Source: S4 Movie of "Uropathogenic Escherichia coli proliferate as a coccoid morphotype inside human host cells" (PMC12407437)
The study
The authors infect cultured human bladder epithelial cells (PD07i line) with the cystitis strain UTI89 and use live fluorescence microscopy to follow how single bacteria grow and divide inside the host cells, and how their division proteins behave there.

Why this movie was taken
It follows one division protein, FtsN, an essential protein linked to septal cell wall synthesis. The bacteria carry mCherry in the cytoplasm (magenta, marks the cell body) and mCitrine-FtsN (green). The three panels are not labelled; they appear to be mCherry in grey (left), mCitrine-FtsN in grey (middle) and the merge (right). Host cells are not visibly marked in these panels. Gentamicin in the medium kills bacteria outside the host cells. HILO illumination, 37 °C. The printed clock runs from 0 to 120 min over 13 frames, so about 10 min apart; imaging started about 6 h after infection. Scale bar 1 µm.

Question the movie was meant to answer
Where is FtsN in bacteria inside a bladder cell, and does its location change over time in relation to cell shape and division?

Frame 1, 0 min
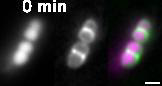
Two uropathogenic E. coli lie end to end inside a bladder epithelial cell that is itself unmarked, and both appear to be committed to dividing again. E. coli normally divides by assembling a ring of FtsZ at midcell, which recruits the rest of the divisome. FtsN spans the inner membrane and arrives late. In work on lab-grown E. coli, it helps switch on the septal wall synthase FtsWI and binds the denuded peptidoglycan of the closing septum, so its build-up at midcell marks a division site that is active or about to be. The experiment asks whether FtsN follows this cycle in the intracellular niche, about 6 h into infection.

Here mCitrine-FtsN forms a band across the middle of each bacterium. In the lower cell the band is brightest at its two edges, as expected for a ring viewed from the side, and the mCherry-filled cytoplasm is slightly pinched there, so constriction has probably begun. Fainter FtsN outlines both cells, consistent with an unrecruited pool in the membrane. The junction between the cells has a cytoplasmic gap but no FtsN band; they are probably sisters whose earlier septum is finished and has released its FtsN. Both are short and plump, roughly 2 µm by 1 µm.

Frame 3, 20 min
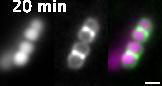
Both bacteria hold FtsN at midcell throughout, at sites that are probably making septal wall, but their cytoplasm is hardly more divided than at the start. The lower cell's waist is only slightly narrower (about 0.88 to 0.84 µm, less than one image pixel), and the upper cell's has not measurably changed, so inward growth of the envelope is still too small to see clearly. The lower FtsN band has drawn in slightly, from about 0.9 to 0.85 µm, which would fit early constriction. In the upper cell the fairly even band now has two bright edges, one stronger than the other, without becoming narrower; a ring seen at a slightly different tilt would look like this. In the lower cell FtsN looked like two edge spots at 10 min and a continuous band again at 20 min; that probably reflects small changes in focus or tilt rather than the ring coming apart.

The pair has barely lengthened, so neither elongation nor septation is fast. A ring still open after 20 min is not unusual in itself: in one study of slowly growing lab E. coli, constriction took about 49 min on average (PMC4388696). The junction between the cells still has no FtsN band, supporting a finished septum there. A blurred mCherry body beside the lower cell is probably another bacterium out of focus, so its FtsN cannot be judged.

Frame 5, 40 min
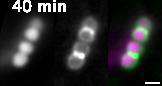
The lower bacterium is now close to splitting its cytoplasm in two. Its mCherry lobes have rounded up with a dimmer gap between them, mostly since 30 min, and the FtsN band in that gap has become shorter, thicker and brighter toward one side. FtsN is probably being gathered into a smaller ring as the septum grows inward, although a slight tilt could add to the lopsidedness. The cytoplasm may still be connected, because a narrow channel would be blurred at this resolution.

The upper bacterium also keeps FtsN at its division site, but there the band now curves over the end of the inner lobe, as if outlining a new pole; a tilted ring could look the same. Its outer lobe has dimmed and blurred, probably by tilting out of focus, so its progress is harder to judge.

The pair is still barely longer, so division is producing nearly round compartments about 1 µm across. FtsN has not left either site.

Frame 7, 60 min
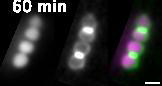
Both bacteria are still closing their septa, with FtsN now concentrated into a compact bar at each site. In the upper cell, the curved band at 40 min became two bright spots at 50 min and a straight bar by 60 min. That favours a tilted ring coming edge-on over my earlier idea of FtsN outlining a new pole. Its mCherry lobes are also more distinct, so constriction has probably advanced there too. The lower cell's band has lost its lopsidedness and shortened slightly, to about 0.6 µm, as expected if FtsN follows the inward-moving septal edge. The bars look brighter, but ring compaction or focus could explain this without new FtsN arriving.

The lower septum, constricting for perhaps an hour, still holds FtsN, so final closure is slow or septal synthesis is still being completed. The outer upper lobe reaches slightly farther out, which could be modest growth or tilt. The upper cell's mCherry has dimmed, probably through a change in focus.

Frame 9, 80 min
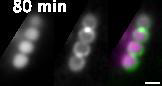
The lower bacterium is finishing its septum and disbanding the FtsN assembly there, while the upper one follows about 10 min behind. In the lower cell, the FtsN bar shrank to a compact spot by 70 min and is only a weak patch at the new pole by 80 min. The upper bar shortened at 70 min and is now a similar spot, about 0.4 µm across and near the resolution limit. This sequence fits a ring closing to a point, then releasing FtsN. Bleaching or focus alone cannot easily explain the lower loss, because the upper spot stays bright.

FtsN now outlines the round compartments more clearly, so released molecules are probably diffusing back into the inner membrane, although focus may contribute. After slow constriction, the last stage took only 10–20 min, so my suggestion of slow final closure looks wrong. The compartments are still touching and have barely grown; mCherry cannot show whether their envelopes have fully separated.

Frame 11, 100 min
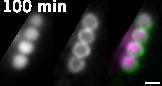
The upper bacterium has now lost most of its FtsN assembly too, so the two divisions have given a chain of four small, nearly round compartments with no FtsN ring in any of them. Its compact spot at 80 min faded to a weak patch at the new pole by 90 min, repeating the lower cell's sequence about 10 min later. By 100 min the lower site no longer stands out from the other contacts. The upper site is only about a tenth brighter than the older junction in the middle of the chain. Neighbouring membranes overlap and add their signals at such contacts, so that could explain much of it, though a little FtsN may be retained at the upper new poles.

FtsN now outlines all four cells fairly evenly, supporting its return to the inner membrane after septum closure, although sharper focus may help the rims stand out. No new midcell band has formed, and the cells remain about 1 µm across with little growth. They are probably newborns that must elongate and build an FtsZ ring before recruiting FtsN again.

One inner cell's mCherry brightened without its sister matching it. That is compatible with separated cytoplasms, but focus or illumination could also explain it.

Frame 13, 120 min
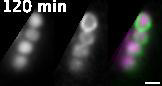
The four bacteria appear to be between divisions, with FtsN spread around the membrane and no new ring that can be made out. The outer upper cell gives the best view: FtsN rims its mCherry-filled interior, with no band across it about 30 min after its septum lost most of its FtsN. One flank of this cell is cut off by the edge of the recorded image at 110 and 120 min, so its rim cannot be followed all the way round and the extra brightness along the cut is not evidence of FtsN. The rim is also brighter toward its sister, away from the cut. A patch at that contact stood out at 110 min and the signal stays raised now, which is probably overlapping new-pole membranes, though some retained FtsN is possible.

This cell has not measurably elongated since 100 min: its FtsN rims at the two poles are still about 0.9 µm apart. Its mCherry brightened while the other three cells dimmed and their FtsN rims blurred, so the chain has probably tilted, and an early FtsN band in those three could be missed.

Overall, FtsN stayed at midcell through constriction, compacted as the septa closed, then mostly returned to the membrane. The movie does not show its first recruitment, because bands were already present at the start.

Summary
Uropathogenic E. coli inside a bladder cell divide by building a septum at midcell. In lab-grown E. coli, FtsN arrives late, helps activate the septal synthase FtsWI and binds septal peptidoglycan. Two adjoining bacteria, probably sisters, already had mCitrine-FtsN bands at midcell at 0 min, and the lower one was slightly pinched. Their cytoplasm changed little over the first 20 min. By 40 min the lower cell's mCherry had rounded into two lobes. By 60 min both cells had compact FtsN bars, and the upper cell's lobes were separating, more plainly by 70 min. The lower bar shrank to a spot by 70 min and nearly vanished by 80 min. The upper bar did the same about 10 min later, leaving a faint patch at the contact. By 100 min FtsN outlined four nearly round compartments, consistent with septum closure and FtsN returning to the inner membrane. No new ring was visible by 120 min, although three cells were out of focus and the fourth was partly cut off by the image edge. The chain lengthened only modestly, by about 13%, and some of that may be tilt.

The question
This movie answers the question partly. FtsN was at midcell while the bacteria constricted (0–60 min), compacted as the cytoplasm separated (60 min, then spots at 70–80 min), and lay mostly around the cell periphery after division (100 min, and the visible part of the outer upper cell at 120 min). Its location therefore does change with the division cycle, much as known from lab cultures, where FtsN leaves the septum later than FtsZ (PMC9525312). The movie does not show FtsN arriving, because bands were present from the start, and it follows no daughter into a new round. The study's S5 movie, with FtsZ labelled too, helps: there FtsN is weak at midcell at first and strengthens later, and a bright FtsN patch remains between the daughters after the FtsZ ring has gone. The present movie covers only two division sites, and without an envelope marker it cannot time final separation. Localization alone does not show that FtsN drives constriction.

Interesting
1. Division outpaced elongation, turning two cells about 1.9 µm long into four compartments about 1 µm across. Uropathogenic E. coli are known to become coccus-like while multiplying inside host cells (PMC9233674). Intracellular conditions may slow side-wall growth more than septation. The small size is clear; the cause is a guess. Measuring length and division timing in many lineages, with pulses of fluorescent D-amino acids, would test it.

2. FtsN's collapse looked abrupt: the lower band narrowed from about 0.9 to 0.6 µm in 60 min, then became a spot and mostly dispersed within 20 min. Closure may accelerate, or FtsN may leave once its septal binding sites are processed. I am moderately sure of the timing, but tilt and resolution limit widths, and clipped brightness prevents an exact count of FtsN in the ring. Faster 3D imaging of FtsN with FtsZ and a membrane marker, plus mutants lacking the SPOR domain or amidases, would help.

3. The daughters stayed in a chain, still touching 30–40 min after FtsN dispersed. Host confinement or delayed envelope separation could explain this; I cannot choose between them. Photobleaching one cell's mCherry would test cytoplasmic continuity, electron microscopy would show envelope links, and releasing bacteria from the host would test confinement.

